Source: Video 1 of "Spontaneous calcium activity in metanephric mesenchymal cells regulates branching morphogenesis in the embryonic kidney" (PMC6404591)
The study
The authors culture kidneys explanted from 14-day-old Sprague-Dawley rat embryos, image calcium in them, and test what calcium signalling does in ureteric bud branching and nephron formation.

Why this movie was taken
It is part of the basic description of calcium in the explants. It shows a kidney after 2 days in culture (DIV2); the caption names no drug treatment. The kidney is loaded with the dye Oregon Green BAPTA-1 AM (green, brighter when cytosolic calcium rises). The dye mainly enters the outer cell layer, which consists largely of metanephric mesenchyme cells surrounding the ureteric bud. Single panel, confocal microscope, x25 water-immersion objective, 37°C. The recording lasts 40 min; the methods give one image every 2 s, and the video plays in 30 s at 40 frames per second. The file has 1200 frames. No scale bar or clock is visible in the supplied frames.

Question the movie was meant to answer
Does calcium change over time in cells of the unstimulated kidney explant, and if so, how are any changes distributed in time and between cells?

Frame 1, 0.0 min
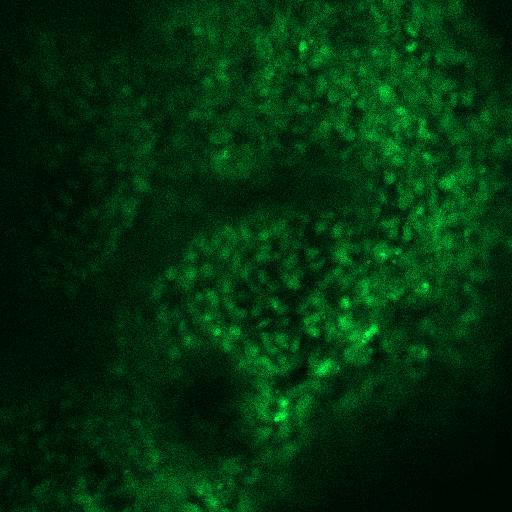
This explanted embryonic kidney is building itself through an exchange between two tissues. In kidneys generally, metanephric mesenchyme secretes GDNF, which drives the epithelial ureteric bud to branch, and the bud returns Wnt signals that keep some mesenchyme cells as progenitors and push others to condense, become epithelial and form nephrons. Calcium could feed into both processes: cells hold cytosolic calcium low by pumping it out or into the endoplasmic reticulum, so brief release from that store or entry across the membrane makes a readable signal. The recording asks whether such signals arise without any stimulus, and whether neighbouring cells share them.

At the start, many small, closely packed cells have taken up Oregon Green BAPTA-1, most likely mesenchyme. They surround an elongated dark zone and a rounder one, probably ureteric bud branches that the dye reached poorly, although tissue lying out of the focal plane would also look dark. Most loaded cells have a similar, moderate signal, consistent with resting calcium, while a few scattered cells or small pairs are much brighter. Those may be caught in a calcium rise, but this single-wavelength dye also shines brighter where a cell has loaded more of it or is dying. Only change over time can separate these.

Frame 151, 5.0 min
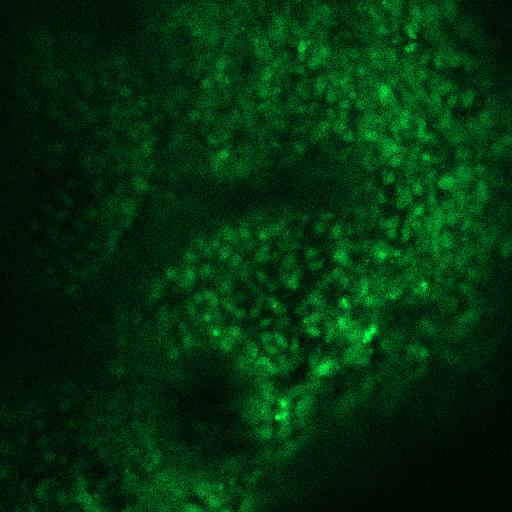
Most mesenchyme cells hold their cytosolic calcium near a steady resting level over these five minutes, but a few already raise it briefly on their own. The clearest is a broad cell, or tight cell patch, at the edge of the rounder dark zone, on the side away from the elongated one. Its Oregon Green BAPTA-1 signal rises around 1.8 min and again from about 3.8 to 4.5 min, each for roughly 40 s, and falls back between. Dye loading would not reverse like this, and surrounding cells keep their level, so the cell has probably released or admitted calcium and then pumped it away. A cell near the explant's outer margin also flashes for about 15 s at 4.5 min. No rise spreads through a group of neighbours.

The brightest cells, including the pair beside the rounder dark zone and the elongated cell nearby, are bright throughout. This weakens the idea that they were caught in a brief calcium rise. Heavier dye loading, sustained high calcium or damage fits better, and brightness alone cannot separate these.

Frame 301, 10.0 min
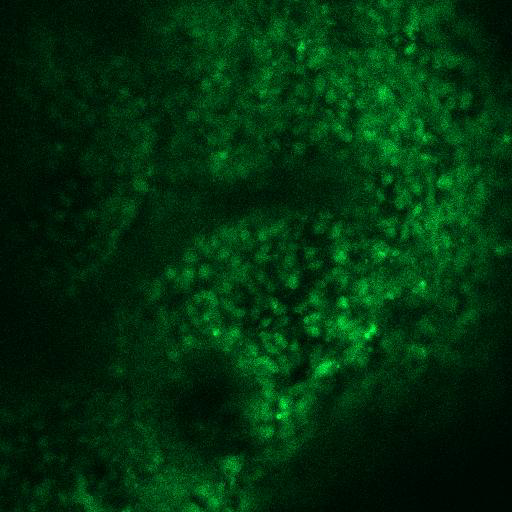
The cell at the edge of the rounder dark zone keeps firing on its own, with two further calcium rises. Its Oregon Green BAPTA-1 signal is up from about 5.1 to 6.9 min, low again until about 9.3 min, then clearly bright at 10.0 min, when a thin extension also shows. Dye loading would not rise and fall this way, and a focus shift should also have changed its neighbours, which stay near their earlier level. Cytosolic calcium has therefore probably risen each time through store release or membrane entry that pumps then reversed; the dye cannot tell which source. A rise of well over a minute is long for a single burst of release, so release or entry probably continued while the pumps worked.

Nothing visibly spreads into adjacent cells, so any coupling is too weak here to recruit them. Elsewhere, a cell between the dark zones flashes once, for about 20 s near 9.4 min. The persistently bright pair and elongated cell remain bright, still favouring heavy loading, sustained high calcium or damage.

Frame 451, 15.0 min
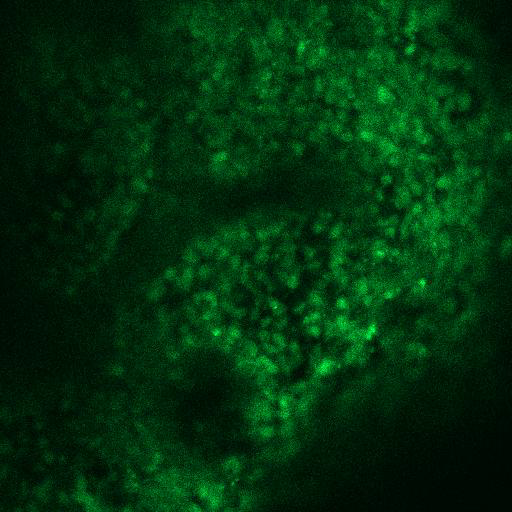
The cell at the edge of the rounder dark zone has cleared its calcium and raised it once more. Its Oregon Green BAPTA-1 signal is low by 10.9 min, jumps at about 12.8 min, peaks near 13.2 min, then stays partly raised and fluctuating until about 15.3 min. A peak followed by a plateau suggests initial release and then continued release or entry, although the dye cannot show the source. The spacing from one rise to the next varies, so this is repeated but not clock-like.

Other single cells join in, mostly toward the explant's outer margin: one flashes for about 20 s at 12.0 min, and another is raised for nearly a minute from about 13.0 min. Neighbours do not follow.

In the persistently bright pair, the lower body vanishes within about 8 s near 14.4 min, as a similar bright body appears briefly nearer the explant margin. The partner and surrounding cells stay in focus, so the lower body probably came loose and drifted off. That fits a damaged cell or fragment better than pumps clearing calcium. Most other mesenchyme keeps a steady resting signal.

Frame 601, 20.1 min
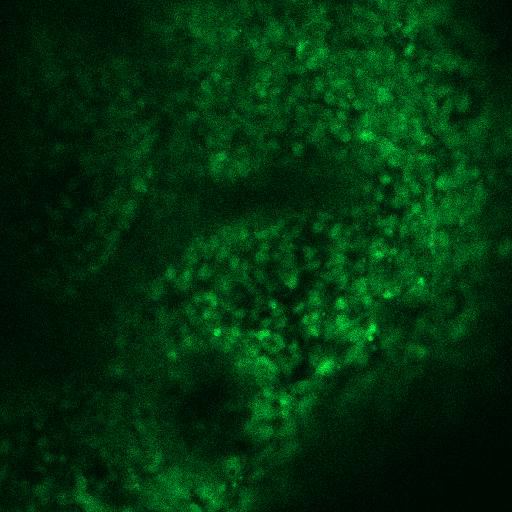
The cell at the edge of the rounder dark zone has fired again after its longest pause so far. Its Oregon Green BAPTA-1 signal stays low from about 15.4 to 18.6 min, is clearly raised from about 18.9 to 20.0 min, and has dropped by 20.1 min. A rise reversed this quickly fits calcium released or admitted, then pumped out or back into the store. The long pause shows that the activity is irregular.

A second cell, in the mesenchyme between the dark zones, has probably raised calcium for longer. Its signal begins to climb near 18.1 min, roughly doubles by 19.8 min and is still high at 20.1 min. Most adjoining cells, including the ring beside it, change little, so a calcium rise is likelier than movement into focus.

Single cells toward the explant's outer margin fire too: one is strongly bright from about 15.2 to 16.8 min, and another from about 18.5 to 19.7 min. Each acts without visibly recruiting neighbours. The elongated cell stays bright throughout, so heavy loading, sustained high calcium or damage remain possible.

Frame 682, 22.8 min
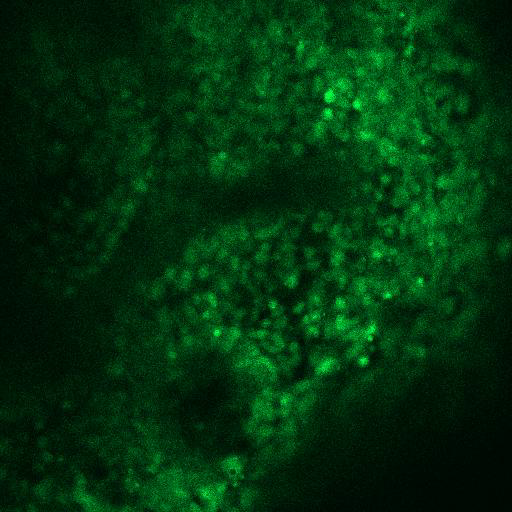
A patch of mesenchyme cells beside the elongated dark zone is passing a calcium rise from cell to cell, the first activity here shared between neighbours. Oregon Green BAPTA-1 first brightens in a few cells near the middle of the patch at about 22.4 min. Within about 20 s the rise spreads unevenly outward, and it is still expanding at 22.8 min. Cells brighten in turn, some dimming as others peak, so the brightest three at this moment are only the ones peaking now. Neighbouring tissue keeps its shape and position, which argues against a focus shift. In fly epithelia, such spread depends on gap junctions and store calcium (PMC5317010); here gap junctions or a released messenger such as ATP could carry it, and the movie cannot tell which.

The edge cell at the rounder zone fires twice more, from about 20.6 to 21.7 min and again from 22.2 min. Beside the persistently bright elongated cell, a compact round body brightens within about 20 s from 21.3 min and stays bright, while the diffuse cell patch next to it dims. That could be a long calcium rise, but sudden rounding or damage of one cell fits as well.

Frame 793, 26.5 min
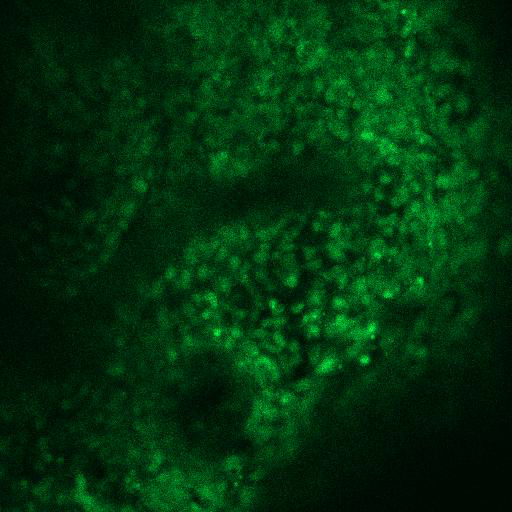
The calcium rise beside the elongated dark zone has finished spreading and been cleared, making it a local, self-limited wave. It keeps recruiting cells after 22.8 min, is widest at about 23.1 min and then spans roughly eight or nine cell widths, with at least two dozen Oregon Green BAPTA-1 peaks inside it. Most members stay raised for only about 20-40 s, and their signal has mostly fallen by 23.4-23.5 min. Cells on the outer side of the patch are among the last to join. The cells remain in place, so death or loss from focus is unlikely; pumps have probably returned calcium to the store or out of the cell. The wave stops within the patch, perhaps because coupling is weaker beyond it or the signal fades with distance. It does not return by 26.5 min.

At the rounder dark zone, the edge cell is bright until about 23.3 min and fires again from about 25.5 to 26.4 min. It does so while the former wave patch is quiet, so its firing does not depend on the group. A few single cells toward the explant's outer margin also fire. Most other mesenchyme stays near resting calcium.

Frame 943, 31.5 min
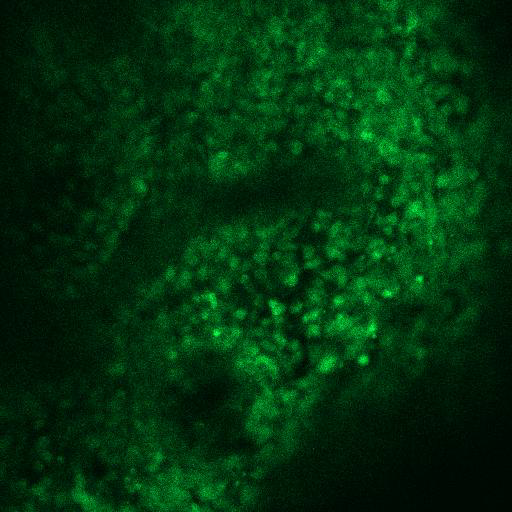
The repeatedly active cell, or tight patch, at the edge of the rounder dark zone has made another long calcium rise. Its Oregon Green BAPTA-1 signal climbs from about 27.4 min, stays high through 29.0 min and falls by about 29.5 min, followed by a small, brief rise near 30.1 min. It is one continuous event of about two minutes, so store release or membrane entry probably offset the pumps throughout. All parts of the patch rise and fall together, which fits one large cell or very tightly coupled cells. Surrounding mesenchyme does not visibly follow.

Other cells fire separately. One between the dark zones brightens strongly from about 30.6 to 31.7 min and returns to rest. Another, beyond the blind end of the elongated zone toward the explant's outer margin, rises within about 20 s near 29.4 min and is still raised at 31.5 min.

Also between the zones, one cell looks broader and brighter from about 27 min onward. This slow change could be a calcium rise, but movement into focus is equally plausible. The patch that carried the wave stays at rest, so shared activity looks infrequent here. The persistently bright elongated cell is little changed.

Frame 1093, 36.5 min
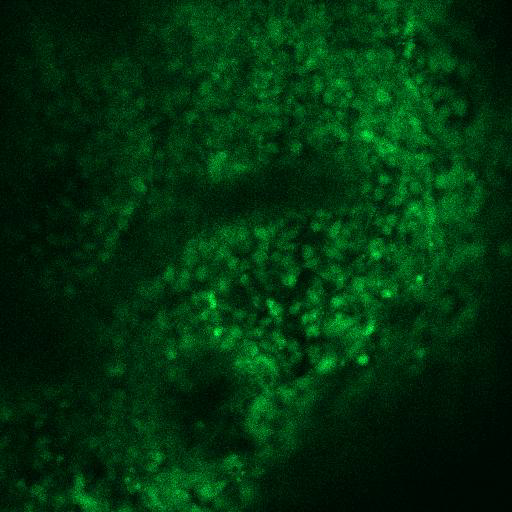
The edge cell at the rounder dark zone has raised its calcium yet again, this time with a slow decline. Its Oregon Green BAPTA-1 signal is weak at 31.5 min, up by about 32.1 min, strongest near 33.6 min, and only partly lower by 36.5 min. Prolonged store release or continued entry that offsets the pumps could explain this. Nearby mesenchyme does not follow.

Between the dark zones, a second site now fires repeatedly. The broad cell's flank brightens near 32.0, 33.8 and 34.6 min for about 30-40 s each, with lower signal between. Its other parts and nearby cells stay steady, so repeated small focus shifts are unlikely; this flank is probably an adjoining cell with fluctuating calcium, which made the first cell look broad and then narrow. Near it, another cell brightens for only about 15-20 s at 33.1 min, a brief single-cell transient.

Beyond the blind end of the elongated zone, the cell that was already raised at 31.5 min clears its calcium near 34 min, ending a rise of more than four minutes. Cells here therefore differ widely in how long they hold calcium up. Most mesenchyme stays near rest, and no wave appears.

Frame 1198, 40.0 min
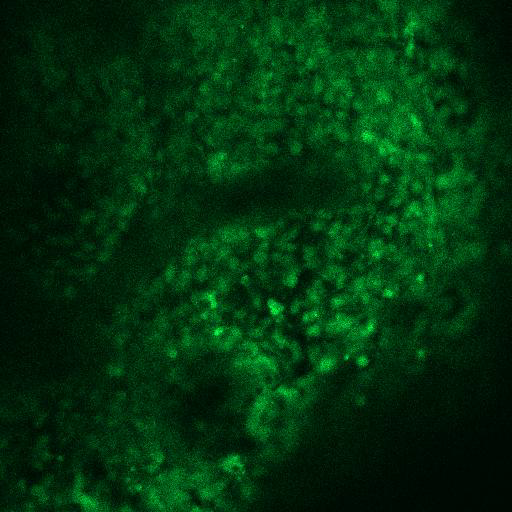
Two separate cells near the rounder dark zone have probably raised calcium within about half a minute of each other. The edge cell, which fires repeatedly, is weak at 37.7 min, bright in Oregon Green BAPTA-1 by 38.4 min and still raised at 40.0 min, another prolonged event. A flattened cell nearer the explant edge brightens from about 37.9 min and also stays bright. Tissue between them does not follow, so no wave links them, and their near coincidence may be chance. A faint round cell also emerges outside the edge by 38.8 min. The rest of the tissue keeps its appearance, so a shift of the whole focal plane is unlikely, although a local movement or a shed cell drifting into view is possible.

The adjoining cell that broadens the bright cell between the dark zones fires again near 39.2 min, and a cell close to the explant's outer margin rises briefly around 38.5 min.

Most mesenchyme stays near rest. Across the recording, unstimulated activity looks sparse, local and irregular: single cells fire briefly at scattered sites, a few sites repeat, and one local wave crosses a patch beside the elongated zone near 23 min.

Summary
Mesenchyme cells around the probable ureteric bud branches hold cytosolic calcium low with pumps and stores, so a brief release or entry stands out. Most cells stayed near rest at any one time, but single cells fired throughout the 40 min. The most active was a broad cell, or tight patch, bordering the rounder dark zone. Its Oregon Green BAPTA-1 signal rose about thirteen times: near 2, 4, 6, 10, 13, 19, 21, 22.5, 26, 28, 30 and 33.5 min, and from about 38 min to the end. Intervals were irregular, with a pause from about 15.4 to 18.6 min.

Beside the elongated dark zone, a local wave began near 22.4 min and spread unevenly from cell to cell across roughly eight or nine cell widths. It was widest near 23.1 min and had mostly cleared by 23.5 min. It did not recur or cross the rest of the tissue. A few bodies stayed bright for long periods; one of the bright pair apparently broke loose near 14.4 min, which fits damage there. Slow drift makes the gradual changes less certain.

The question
Yes. Calcium very probably changes without added stimulus: signals rise and reverse within seconds to minutes while neighbouring cells keep their shape and brightness. In space, about thirty sites in this field showed clear transients, mostly single cells scattered through the mesenchyme and toward the explant's outer margin, plus one patch that carried a wave. In time, most transients outside the edge cell lasted about 20-60 s, a few lasted several minutes, and about a dozen sites repeated without a regular rhythm. Events occurred in every part of the recording. These counts include only clear rises, so weaker or shorter ones may be missing. Whether bud cells, poorly loaded here, are active cannot be judged, nor can the calcium source. In mouse kidney rudiments, blocking calcium/NFAT signalling reduces nephron formation (PMC3070816), so such transients could matter for development, but this movie does not test that.

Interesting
First, one site beside the rounder dark zone fires repeatedly while most surrounding tissue stays quiet, and all its parts rise together. It could be a cell with unusually excitable stores, or one receiving a local bud signal. I am confident of the repetition, less so that it is a single cell. Deplete stores with thapsigargin or remove external calcium, then stain for Six2 and bud markers.

Second, the wave near 23 min passed through at least two dozen signal peaks in about 40 s, then stopped. Cells brightened in turn and unevenly, so regeneration from cell to cell through gap junctions, or a diffusing messenger such as ATP, could explain it. I am confident of the spread, not of its carrier or trigger. Compare gap-junction block with apyrase or P2-receptor block, imaging faster.

Third, cells beside the rounder zone gradually form a ring, clearer from about 30 min, near where the bright pair sat at the start. It could be an early epithelial vesicle, but a slow focus change may simply have revealed it, so my confidence is low. Z-stacks and staining for Lhx1, E-cadherin and laminin would test this.

